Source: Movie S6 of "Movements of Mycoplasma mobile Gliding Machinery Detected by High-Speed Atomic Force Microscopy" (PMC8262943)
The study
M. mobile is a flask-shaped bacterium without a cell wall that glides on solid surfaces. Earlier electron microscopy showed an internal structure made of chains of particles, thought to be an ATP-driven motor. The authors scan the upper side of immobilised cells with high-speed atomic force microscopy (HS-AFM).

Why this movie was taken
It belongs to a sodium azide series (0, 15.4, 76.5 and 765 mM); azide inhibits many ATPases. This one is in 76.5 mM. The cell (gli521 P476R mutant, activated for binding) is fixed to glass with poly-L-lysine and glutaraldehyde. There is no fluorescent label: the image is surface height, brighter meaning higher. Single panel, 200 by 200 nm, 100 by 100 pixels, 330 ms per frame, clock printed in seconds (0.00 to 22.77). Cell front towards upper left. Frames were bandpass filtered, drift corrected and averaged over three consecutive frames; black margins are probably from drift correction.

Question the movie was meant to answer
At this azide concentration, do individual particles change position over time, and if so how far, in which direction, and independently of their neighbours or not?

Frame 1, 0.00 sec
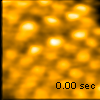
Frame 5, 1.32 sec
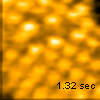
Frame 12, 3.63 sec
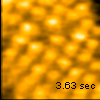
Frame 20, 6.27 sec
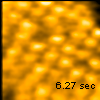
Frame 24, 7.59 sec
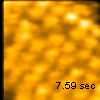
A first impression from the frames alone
Two adjacent lattice sites look empty for the whole movie, and the most changeable particles border them. The tall front particle and the central particle lie roughly 60 nm apart along one row, about twice the ~32 nm spacing, with a persistently low patch between them. The next row toward the edge has a similar double gap. The two gaps line up across the rows. Extending that line roughly meets the switching front partner on one side and, on the other, the edge particle that becomes tall and stays so. A break in the chains (absent, undocked or deeply sunk units) could loosen the units around it, so the largest excursions may report a lattice defect more than azide dose. The notes call the lattice intact and do not mention this. The gap geometry is seen; the role as a defect is inference. Bandpass filtering can darken the surround of tall peaks, which may exaggerate the gaps.

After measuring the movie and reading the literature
Two empty places in a bacterial motor array
In one cell's orderly array of motor particles, two places look empty for the whole 23-second movie, but the particles beside them do not wander sideways more than others, and whether a unit is missing there or only sunk cannot be told.

First, what is missing: no unfiltered height map of this movie and no electron micrograph of this cell is available, so whether a unit is absent or sunk is untested, and the link to mobility came out against the first reader.

Mycoplasma mobile carries chains of motor particles beneath its membrane, and AFM feels each as a bump. In this one cell, two interior places lack a bump in 70 of 70 frames. A fitted lattice has spacings of 31-32 nm in both directions. Both places are predicted by four neighbours and read 109-110 on the display height scale, like ordinary spaces between particles (106-129), while occupied sites read 163 or more. They are diagonal, not nearest, neighbours. Filtering darkens the surroundings of tall bumps, but a normal particle would still stand out in all simulated settings; a half-sunk one could be missed in some.

The proposed loosening is not supported. Among 25 tracked particles, sideways wandering is unrelated to distance from the holes: bordering particles wander 3.2 nm, others in the upper half 3.6 nm. Height fluctuation is larger nearby (rho -0.61), even after allowing for mean height and front position, but 14% of fake hole positions do as well, and the trend weakens to -0.33 or -0.37 after allowing for image position or the cell edge. A height-only effect is therefore open, not shown.

Other movies give limited help. A lasting hole occurs in 1 of 3, in the azide-free cell, with only two occupied neighbours. In S7 a four-neighbour site fades after the start, and other sites fade or return. S5 could not be indexed.

One particle next to a hole, at x36,y46, loses its height between about 14.5 and 16 s without a clear sideways step. A faint peak remains in most frames and height is partly recovering at the end. In S7 another site drops and returns. Some empty places may thus be height states, though weaker contact between tip, membrane and particle could look the same. With 6 of 25 particles bordering a hole, its location may be chance.

Fig. 3C of the source paper shows both places untraced, with traces ending at 13.2 s; the passages read do not mention them. Passages from three related structure papers returned nothing on missing units; the 2024 tomography paper was not opened. My conclusion: two clearly measured empty sites in one cell, probably ordinary imperfection, cause unknown. The useful next test is raw height at these sites over longer movies, and a count of missing units per chain by tomography.

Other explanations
1. Vacancies loosen their neighbours (first reader). For: height SD higher nearby and still -0.68 after mean height and front position; the front partner is mobile; a bordering particle later fades. Against: no lateral relation; 14% of fake locations give as strong a height correlation; height SD also rises towards the upper right cell edge (rho 0.64; distance effect -0.37 after that); no replication could be tested. About 0.12; a height-only effect is not excluded.
2. Filter lobes of tall neighbours hide particles. A full-height unit is excluded in all 12 simulated settings (at least 0.40 and a peak); a half-height unit is not, since some settings give -0.15 to 0.1 without a peak. Full-height under 0.03.
3. Units present but sunk, in a reversible height state. For: x36,y46 loses height without a clear sideways step; S7 x58,y56 drops to 112 and returns to about 190. Against: V1 and V2 never rise to particle height; the paper's described inward moves are only about 2 nm, sideways by 9 nm, and brief. About 0.25, overlapping the best explanation.
4. Local damage or stiffness from tip or fixation: untested, about 0.1.
5. Residual drift or splice: common residual drift 0.5 and 1.0 nm, half-movie correlation 0.90 at zero shift. Negligible.

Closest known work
Nearest opened: PMC8262943 (source): same field and holes in Fig. 3C, not described there. What is left as new is only the measurement of two empty sites in one cell and the fading of one neighbour.
PMC6935860 (keyword passages): about 28 chains of 17 particles, nucleotide-dependent spacing; the passages returned do not describe missing units.
PMC8406192 (keyword passages): HS-AFM of isolated particles shows peaks being shed; a possible precedent for loss of parts, not empty sites in a cell.
PMC11864180 (keyword passages): cryo-EM dimer fitted to averaged chain density; nothing on gaps in the passages returned.
PMC11347822 (seen only in a reference list, not opened): negative-stain tomography of the internal structure, the likeliest prior report of broken chains, so novelty is unproven.
Vacancies in ordered protein arrays are established general knowledge; searches 28 and 39 gave no close match.

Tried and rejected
- Same cell in S6 and S7: cross-correlation 0.38 versus 0.30-0.35 for S5 and mirrored S4, not shown.
- Filter origin of the holes: rejected for full-height units only.
- Lateral mobility versus distance: no relation; the tracker does find the front partner's motion, 95th percentile 11 nm.
- Height variance versus distance: present in S6, not specific against fake pairs or position, not testable elsewhere.
- Amplitude fit: V1 -21.5 and V2 4.5 versus 58-147 for interior particles; the PSF was approximate, and two other PSFs gave both negative.
- The automatic lattice walk misassigned border sites (it called the occupied x72,y15 empty) and failed in S5; its border calls were not used for S6.
- The first mobility script failed on a syntax error and was rerun.

